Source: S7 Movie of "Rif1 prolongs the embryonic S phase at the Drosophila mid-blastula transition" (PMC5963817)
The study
The authors film fluorescently tagged proteins in living Drosophila melanogaster embryos to ask how the length of S phase is controlled around the mid-blastula transition (cycle 14). They test the roles of the protein Rif1 and of cell cycle kinases such as Cdk1, whose activity normally falls at this transition.

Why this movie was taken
It is the treated case in an experiment that raises Cdk1 activity. The embryo was injected in cycle 13 with mRNA for Cdc25 (twine), a Cdk1 activator; the buffer-injected control is not in this file. Green is Rif1-GFP; magenta is mCherry-PCNA, a replication protein recruited to DNA where it is being copied. Single panel, merged colours, 100x oil objective, one z stack every 2 min; the printed clock runs from 0 to 1 h 16 min. The caption says S phase 14, but which cell cycle stage clock zero corresponds to is not stated. Scale bar 4.10 µm.

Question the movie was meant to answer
Does added Cdk1 activity affect where and when Rif1 and PCNA signals are seen in the nuclei, and if so how?

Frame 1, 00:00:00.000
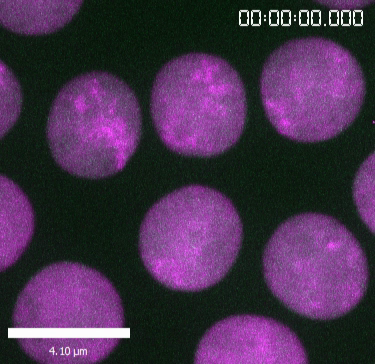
These are nuclei of a syncytial fly embryo, lying in one layer beneath the surface and sharing cytoplasm, so their cycles run nearly in step. Early cycles copy all DNA within minutes. From other work, S phase lengthens sharply at cycle 14, when Cdk1 activity falls and blocks of satellite heterochromatin replicate late, one after another. Rif1 binds these satellites and delays their replication, probably by bringing in phosphatase PP1 to oppose the kinases that fire origins; it leaves each block before PCNA arrives there. Injected twine mRNA should keep Cdk1 active, testing whether the kinase drives Rif1 off early or prevents its binding.

All nuclei here are in interphase: they are round, smooth-edged and filled with PCNA, which is excluded from the cytoplasm. Several hold irregular brighter PCNA patches, strongest in the upper-left nuclei, so some sequences are still being copied there, while neighbours are almost even, with little concentrated replication in this view. Rif1 is spread through the nucleoplasm without distinct foci. That pattern fits late S phase, probably of cycle 13, with neighbours slightly out of step. Rif1 already displaced by Cdk1 in cycle 14 could look similar; a mitosis in coming frames would help decide.

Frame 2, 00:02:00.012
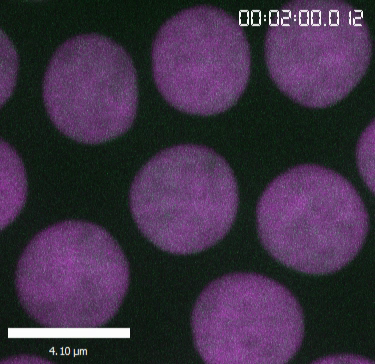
The nuclei have finished their last visible replication. The PCNA patches in the upper nuclei, and the smaller spot in the nucleus at right, are gone, leaving PCNA almost evenly spread through every nucleus. PCNA clamps are normally unloaded once new strands are joined, so the remaining signal is probably mostly a free nucleoplasmic pool. Nuclei that differed two minutes ago now look alike, which supports late S phase with neighbours slightly out of step. A shift in focus could hide a patch in one nucleus, but hardly in all of them.

Rif1 still forms no foci, and PCNA stays nuclear with smooth borders, so the nuclear barrier is intact and mitosis has not visibly begun. In other work, unfinished replication restrains Cdk1 through the checkpoint kinase Chk1; its completion would lift that brake, and the added Twine should push the same way. This favours the end of cycle 13, but only a division would settle it.

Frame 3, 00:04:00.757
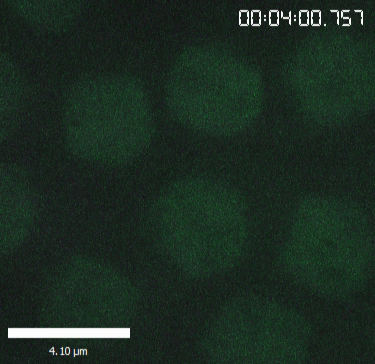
The nuclei have entered mitosis. Within one two-minute interval, PCNA has left every nucleus in view and spread into the surrounding cytoplasm, which looks slightly brighter than before. Destruction of PCNA or a focus change would not explain that rise. Cdk1 has probably phosphorylated pore and lamina proteins, making the nuclear envelope leaky and letting the free PCNA pool escape. The near-simultaneous loss fits a mitotic wave passing through shared cytoplasm.

Rif1 behaves differently: it lingers as a faint, blurred cloud where each nucleus was. Fly embryos are known to keep envelope membranes around the spindle, so this large protein may leak out more slowly than PCNA. Rif1 shows no compact chromosome-shaped signal, giving no sign that much of it is on condensed chromatin, though DNA itself is unlabelled.

This strongly supports the earlier reading of late cycle 13. The next interphase should then be cycle 14, although Twine could in principle also force an early mitosis 14.

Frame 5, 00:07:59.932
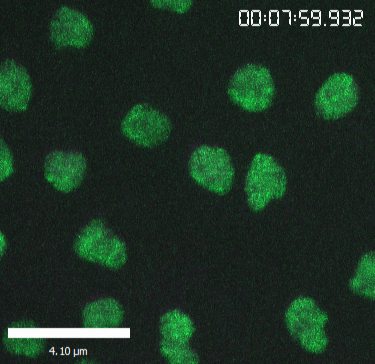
The nuclei have divided and are in telophase or just past it, and Rif1 has loaded onto the daughters' chromatin. About twice as many nuclei now occupy the field, each much smaller, with the lobed outlines of still-compact chromatin. By six minutes Rif1 had dispersed completely, with no chromosome-shaped signal; two minutes later it is concentrated in every daughter. So Rif1 was largely off mitotic chromatin and returned within one interval.

Cyclin destruction at anaphase probably caused this: without cyclin, Cdk1 falls despite added Twine, and phosphatases can restore Rif1's DNA binding. Renewed nuclear import could contribute, but PCNA shows only a bare trace in the daughters, so Rif1 has accumulated first. This places Rif1 on chromatin before visible replication begins.

Rif1 covers the chromatin broadly, mottled but without distinct satellite foci. This is most likely the start of cycle 14, and Twine has not blocked initial Rif1 loading. Whether Rif1 stays as Cdk1 rises again is the real test.

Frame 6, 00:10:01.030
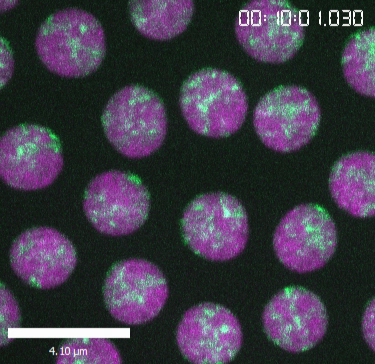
The daughters have rebuilt their nuclear envelopes and begun interphase, almost certainly of cycle 14. Within one interval the compact, lobed nuclei have become smooth and round, about one and a half times wider, and PCNA has gone from a trace to filling every one. Restored import probably drives both changes, bringing in replication proteins as chromatin decondenses. PCNA is broad, with no clear replication foci, which fits early S phase with many euchromatic origins firing at once, although free PCNA would add to the same haze.

Rif1 has changed from a nearly uniform coat to irregular interior patches and small caps at the nuclear edge. It was probably lost from most chromatin but kept on satellite blocks, though swelling would also thin the weaker signal. The edge caps contain little PCNA; interior patches overlap it, which free PCNA or overlap in depth could explain without replication there.

So the added Twine has not prevented Rif1 from forming these domains. How long they last is now the test.

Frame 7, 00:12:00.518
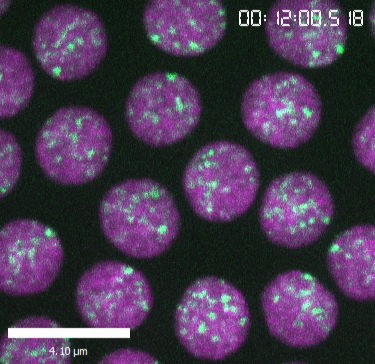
The nuclei are about four minutes past telophase, and Rif1 has gathered into discrete domains. The diffuse patches and edge caps seen two minutes ago have become many separate, sharp foci, often with one or two especially bright ones at the nuclear edge, while the nucleoplasm between holds less Rif1. Rif1 has probably been lost from euchromatin and kept on satellite blocks, which in other work become compact early in cycle 14; chromatin condensing around Rif1 already bound there would sharpen the foci too.

The nuclei have widened by roughly 15%, so import continues. PCNA stays broad but grainier, with small bright spots between Rif1 foci, consistent with euchromatin replicating first. Many Rif1 foci lie over PCNA signal, yet no strong PCNA focus marks them, so free PCNA or overlap in depth remains enough to explain this.

Any extra Cdk1 activity from Twine has therefore not blocked Rif1 from building satellite foci. Early removal remains possible.

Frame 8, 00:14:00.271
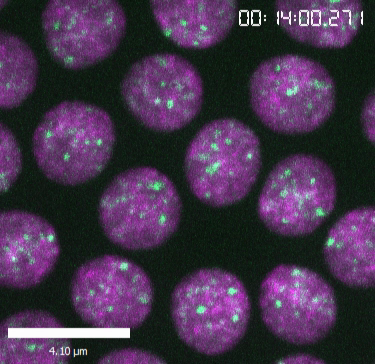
Rif1 is retreating to fewer sites, about six minutes after telophase. Some of the small foci seen two minutes ago have faded, leaving compact bright ones in each nucleus and less Rif1 in the background; some edge caps have also dimmed. The bright foci and the Rif1 held in foci have both fallen by about a fifth, so rotation or a focus shift is unlikely to explain it all. Smaller blocks have probably begun releasing Rif1, as expected if Cdk1, or kinases it supports, push Rif1 off. Merging of neighbouring blocks could also lower the count, and growth of the nuclei, now only about 5% wider, would dilute faint signal a little.

PCNA remains broad but is becoming uneven, with brighter interior patches in several nuclei and a few pale spots where it may overlap Rif1. The strongest Rif1 foci mostly still lack a matching PCNA focus, fitting continued euchromatic replication while major satellites wait. In another embryo of the same study, with the same markers and no reported Twine (movie S3), Rif1 in foci is still building up at this age. The loss therefore looks premature, although that embryo is not the buffer-injected control.

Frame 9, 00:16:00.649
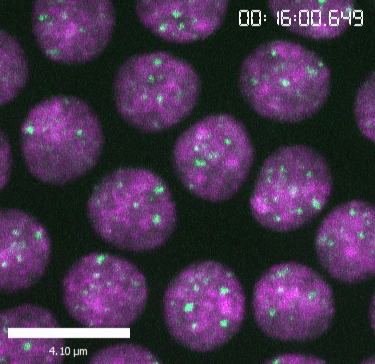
Replication is becoming concentrated at fewer places, about eight minutes after telophase. PCNA, which was only uneven two minutes ago, now forms distinct bright patches in most nuclei, with weaker, smoother signal between them. Many euchromatic forks have probably finished and released their clamps, while local groups of later-replicating sequences engage more PCNA.

Rif1 continues to retreat: weaker foci have faded, and elongated domains near the centres of two neighbouring nuclei have shrunk to smaller spots. Loss of Rif1 from part of each block could explain this, as could compaction or rotation of the block.

The brightest PCNA patches mostly lie beside the remaining Rif1 foci and contain little Rif1. That separation fits replication starting where Rif1 is absent or has left, but the nuclei have shifted too much to show that a particular Rif1 site became a PCNA patch. A few pale foci still combine both signals, perhaps through overlap in depth. The strongest Rif1 blocks persist, so any added Cdk1 activity has not yet cleared them.

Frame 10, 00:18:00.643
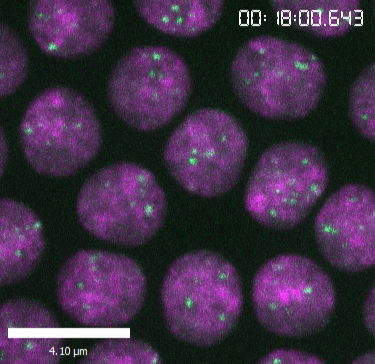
Rif1 continues to leave its sites, about ten minutes after telophase, while replication remains concentrated in local patches. The nuclei now hold about half as many bright Rif1 foci as two minutes ago. A strong central focus in one upper nucleus has almost vanished although an edge domain in the same nucleus has brightened, so satellite blocks probably release Rif1 at different times. The brightening of a few domains elsewhere may reflect rotation or focus, and probably not new binding.

The lower-right nucleus shows how easily a handover could be misread. Its three main Rif1 domains keep their arrangement, the upper one fainter, while a small pale focus near the centre has faded and strong PCNA lies beside it. However, PCNA was already strong at that pale focus two minutes ago, so this patch did not arrive after Rif1 left. Either forks entered part of the block before all its Rif1 was gone, or two domains overlap in depth.

A neighbouring nucleus has kept its Rif1-poor PCNA patch at the edge, suggesting sustained replication of a large block. Extra Cdk1 activity could hasten these losses, but several strong Rif1 foci remain.

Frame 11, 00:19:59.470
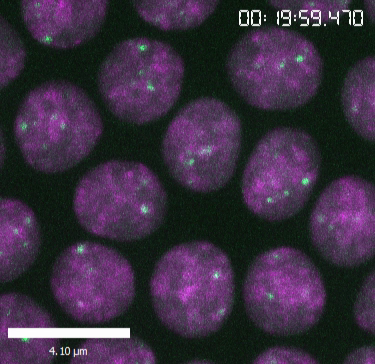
Rif1 has left more of its sites, about twelve minutes after telophase, and one nucleus now shows a clearer handover to replication. In the lower middle nucleus, two Rif1 domains along one side keep their places and serve as landmarks; the strong third focus is gone, and a bright PCNA streak lies close to where it sat. Rif1 has probably released this satellite block and its origins have fired, within one interval.

In the nucleus above and to its right, a cluster of small Rif1 foci has shrunk to three, and its large PCNA patch at the edge has faded. The strong PCNA patch in the lower-right nucleus has also dispersed, so copying of these blocks has probably finished, though rotation could contribute.

Untreated S phase 14 is known to last roughly an hour, with Rif1 leaving late satellites gradually. Such early loss would fit extra Cdk1 activity, but bright Rif1 foci persist and the control is still needed.

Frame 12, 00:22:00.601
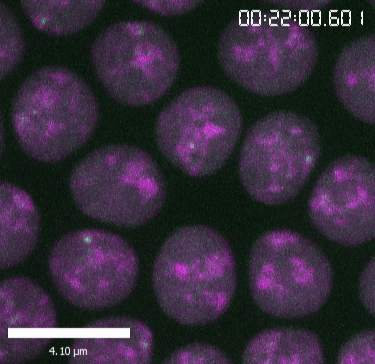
Rif1 has now left most of its remaining sites, about fourteen minutes after telophase, and the nuclei have begun a concerted burst of late replication. PCNA, spread among many small patches two minutes ago, is gathered into large ones in nearly every nucleus, with less between them, so clamps are probably loading on satellite blocks while euchromatic copying is ending.

The handover is clearest in the lower-right nucleus, where PCNA patches lie at or close to the top and left sites that held Rif1 foci. Its lower-middle neighbour shows the same exchange at both landmark domains. Across the nuclei, PCNA is higher at sites Rif1 has just left than it was before, and higher than at comparable positions elsewhere, which focus shift or bleaching would not explain. The patches are broader than the former foci, probably because Rif1 marked only part of each block, or the chromatin opened during copying.

Every nucleus lost foci in this interval, but this continues a steady decline from about ten bright foci each at 16 minutes to five, three and now fewer than one. A shared kinase threshold is therefore possible but not required. In other work each Rif1-PP1 hub stabilises itself and disperses abruptly (PMC9245680), which would also clear the last few blocks quickly. A few weak Rif1 foci persist, mostly near nuclear edges.

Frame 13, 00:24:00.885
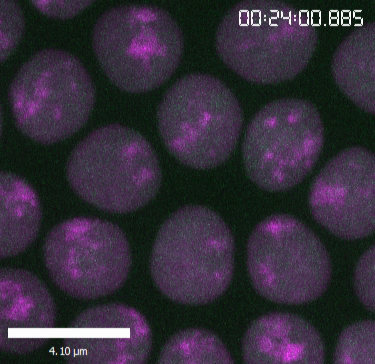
The nuclei have released Rif1 from their last visible satellite blocks, about sixteen minutes after telophase, and those blocks are now replicating. Three nuclei that each kept a Rif1 focus near the edge (top, right and lower left) now have a PCNA patch at the matching place. Rif1 remains as a faint nucleoplasmic haze that has barely brightened as the foci vanished. So little Rif1 was left in foci that the haze cannot show whether the released protein stayed in the nucleus, was exported or was destroyed.

Blocks that lost Rif1 earlier are finishing. In the lower middle nucleus, the strong PCNA patch on one side has vanished and the two landmark domains are nearly gone; its right-hand neighbour has lost one of three patches. Clamps are probably unloading as copying ends, though a block could have turned out of focus.

Thus the order of copying follows the order of Rif1 release, although order alone does not prove that release starts copying. At this age, nuclei in the embryo without reported Twine (movie S3) still keep nearly all of their focal Rif1, and a normal S phase 14 lasts about an hour. Replication here is nearing its end far sooner, which strengthens the case for Cdk1-driven release.

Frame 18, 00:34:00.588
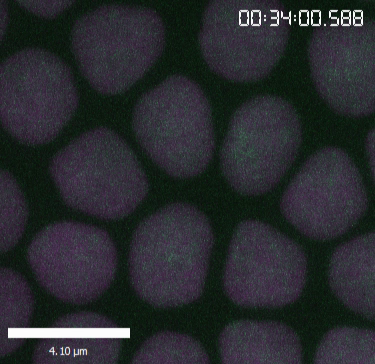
The nuclei have finished this S phase. Two minutes after the previous note only a few small PCNA patches remained, and by clock 28 minutes, about twenty minutes after telophase, every visible nucleus held PCNA evenly, so clamps have been unloaded after the last satellite DNA was copied. This is closer to the roughly 15 minutes of a normal S phase 13 (PMC7608951) than to the hour of S phase 14. In the embryo without reported Twine (movie S3), nuclei of this age still carry strong Rif1 foci, and their large late PCNA patches have not yet appeared. The short duration and early Rif1 release therefore fit Cdk1-driven replication, although one embryo is not a matched injection control.

The nuclei then stay in interphase. Before the last division they lost PCNA within about four minutes of finishing replication, but here they have kept it for six. This resembles a post-replication gap and supports cycle 14; Cdk1 may be enough to remove Rif1 but not yet to start mitosis.

Rif1 has begun to gather weakly in the nucleus right of centre and its lower-middle neighbour. It may be rebinding copied satellites, though focus could contribute. The more angular nuclei probably reflect cytoskeletal forces or crowding.

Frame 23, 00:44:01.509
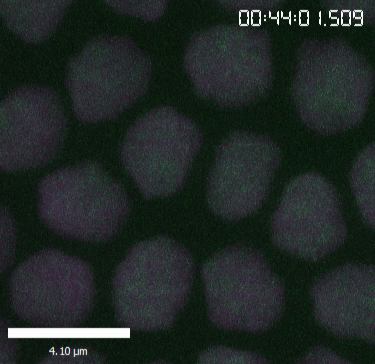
The nuclei remain in interphase without visible replication, about 36 minutes after telophase. PCNA has formed no lasting patches since clock 28 minutes, which strengthens the case that S phase 14 really finished early: in a normal one, late satellites would still be copying now. PCNA also stays nuclear, so the envelope barrier is intact and any extra Cdk1 activity has not yet pushed the nuclei into mitosis. Its slow dimming relative to Rif1 could be bleaching or a shrinking free pool, and is not the sudden release seen before the last division.

Rif1 stays nuclear and mostly diffuse. Its weak gathering in the nucleus right of centre lasted about ten minutes on the same side, without extra PCNA there, and has now faded. That is too long for a flicker, but it never sharpened into a focus, so rebinding to satellites remains only a possibility. A loose concentration persists in the upper-right nucleus.

Several nuclei are more angular and slightly smaller in cross-section. They may be elongating inward as cellularization begins, but membranes and depth are not shown.

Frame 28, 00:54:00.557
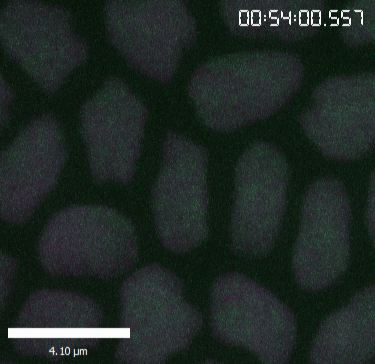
The nuclei are still in interphase about 46 minutes after telophase, but they are being strongly reshaped. Over these ten minutes, rounded nuclei have become oblong or bean-shaped: three neighbours near the centre narrowed while lengthening by about a quarter to a third, mostly between clock 48 and 54 minutes. In two of them the cross-section also jumped by more than a quarter within about four minutes, after shrinking earlier or holding steady. A nucleus is unlikely to swell that fast, so the section probably now cuts these nuclei at a different depth or tilt. Their similar area at the start and end therefore does not rule out inward elongation. Neighbours lengthen in different directions and some are dented, so uneven local forces fit better than uniform stretch. Microtubules, actin or tissue movement around cellularization are candidates, but none is labelled.

Replication shows no sign of restarting. PCNA remains even and nuclear, so the nuclei have now gone about 26 minutes without visible copying or mitotic envelope breakdown. This makes a mere pause before late satellite replication less likely. Rif1 shows only faint, passing concentrations, with no lasting foci.

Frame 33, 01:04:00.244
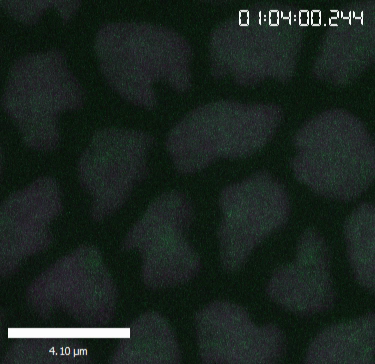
The nuclei are being folded as well as stretched, about 56 minutes after telophase. Several have gained clefts: the one in the upper nuclei opened by clock 58 minutes, then lasted and deepened, so it is sustained deformation and not flicker. The three elongated neighbours near the centre have shortened into pinched or tapered forms, so their lengthening was temporary. In other work, microtubules from the centrosomes push into cycle 14 nuclei, and lamina proteins such as Kugelkern make the envelope lobulate; both probably act here. Nuclei in the embryo without reported Twine (movie S3) also become angular and notched in cycle 14, so folding need not be a Twine effect. Some cross-sections have shrunk, as inward elongation would predict.

Replication has not restarted, and PCNA stays even and nuclear despite these folds, so the envelope barrier holds.

Rif1 has formed loose concentrations in the middle, lower-left and lower-right nuclei, recurring in the same part for roughly four to six minutes. The middle one is the clearest, nearly twice the nuclear average since clock 62 minutes, with no matching rise in PCNA. Rif1 may be rebinding satellites, perhaps on clustering heterochromatin, though sharp foci are absent and crowding by folds could contribute.

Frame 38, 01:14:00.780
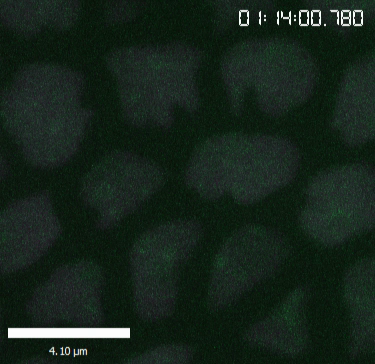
The nuclei are still in interphase about 66 minutes after telophase, and Rif1 now looks more likely to be rebinding DNA in places. The loose Rif1 concentrations in the lower-middle and lower-right nuclei have recurred through these ten minutes, and another appeared in the right-hand nucleus by clock 68 minutes and persists weakly. That nucleus is fairly round, and PCNA is not enriched at the same spot, so crowding by folds is a weaker explanation. In the lower-middle nucleus Rif1 has stayed at about 1.8 to 2 times the nuclear average, with PCNA there only slightly raised, so this concentration is clear of the noise; the others are weaker. Clustered heterochromatin is a plausible site, but no sharp foci form and DNA is unlabelled.

Folding continues unevenly: one upper nucleus opened a cleft that deepened, while others became narrower or tapered, fitting sustained local forces on the envelope.

PCNA stays even and nuclear, about 46 minutes after copying ended. Extra Twine has therefore been followed by one brief S phase, with no visible second round or mitosis. Comparison with a matched injection control is needed to attribute that shortening to Cdk1.

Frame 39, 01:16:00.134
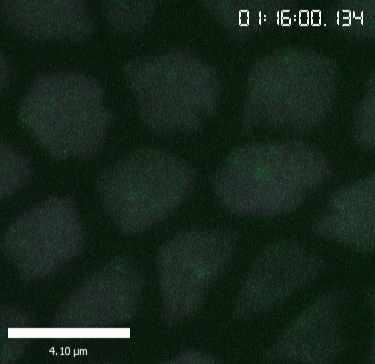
The nuclei end the movie in interphase, about 68 minutes after telophase. The deep cleft in one upper nucleus is no longer visible and its neighbour's notches have shrunk, while the tapered nucleus at middle left has a broader cross-section. The force on the envelope may have eased. However, the whole layer also slid by about a third of a nuclear diameter, several times its usual drift, so the section may now cut the nuclei at another depth, where folds are shallower.

Rif1 keeps its concentration in the lower-middle nucleus despite this shift, still about 1.7 times the nuclear average, and a weaker one has appeared in its neighbour above and to the right. This modestly favours rebinding to heterochromatin, but the lower-right concentration has become more diffuse and no sharp focus has formed.

PCNA remains even and nuclear. The treated nuclei therefore released Rif1 early, copied their satellites quickly, and did not visibly replicate or divide again. Whether Cdk1 caused this rests on the buffer-injected control.

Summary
Nuclei sharing one cytoplasm cycle nearly in step; Rif1 marks satellite DNA that must wait, and PCNA marks DNA being copied. At 0 min the nuclei were finishing S phase, almost certainly of cycle 13. By 4 min PCNA had escaped into the cytoplasm as mitosis began, and by 6 min Rif1 had dispersed. At 8 min Rif1 coated telophase chromatin, probably because Cdk1 activity had dropped. By 10 min PCNA had refilled the daughter nuclei, and by 12 min Rif1 had gathered into sharp foci, about 16 bright ones per nucleus. These then fell steadily, to about 10 at 16 min, 3 at 20 min, fewer than 1 at 22 min and none at 24 min, while PCNA went from broad signal to local patches, largest at 22 min. PCNA was even by 28 min, so S phase lasted about 20 min after telophase, far below the roughly one hour normal for cycle 14. The nuclei then stayed in interphase to 76 min, deforming but showing no second replication or mitosis.

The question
The movie answers this partly. With added Twine, Rif1 still loaded onto chromatin (8 min) and formed satellite foci (10–12 min), so initial binding was not blocked. Foci were then lost over about 12 minutes (12–24 min). PCNA appeared at or near several vacated sites, most clearly at 22 and 24 min. In an embryo of the same study with the same markers and no reported Twine (movie S3), focal Rif1 stayed near its peak at 20 min after telophase, foci lasted past an hour in nearly all nuclei, and late PCNA patches were most extensive near 58 min. Treatment thus left the sequence of Rif1 then PCNA in place but greatly advanced it, fitting Cdk1 driving Rif1 off early; later work by others summarises the original result the same way (PMC9245680). However, Cdk1 activity was not measured, the buffer-injected control is absent, and two-minute sampling cannot show whether Rif1 loss causes PCNA recruitment.

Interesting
First, every nucleus lost most of its last foci by 22 min, as large PCNA patches appeared. The loss of foci was the end of a steady decline, so it need not mean a shared kinase threshold; each hub may simply disperse abruptly. I am confident of the decline, not of its cause. Faster imaging with a Cdk1 activity sensor, at graded Twine doses, would test it.

Second, the nuclei neither divided nor visibly replicated again for about 48 minutes after copying ended, whereas a rif1 mutant embryo in this study divides again about 23 min into interphase 14. Twine's half-life normally falls from about 20 to 5 min in this interphase (PMC7162543), so the added Twine may have been destroyed before it could drive mitosis. The arrest is clear, its reason unknown. Measuring Twine and Cdk1 activity, or adding stable Cdc25 or cyclin, would separate these.

Third, diffuse Rif1 concentrations recurred in some nuclei late on. The lower-middle nucleus held one at nearly twice the nuclear average from 62 to 76 min, with little or no PCNA enrichment. Rif1 may rebind copied heterochromatin as kinase activity falls. The concentration is real in that nucleus, but its site is unknown, and nuclei were folding. Co-imaging HP1 or a satellite probe, with photobleaching recovery of Rif1, would test it.

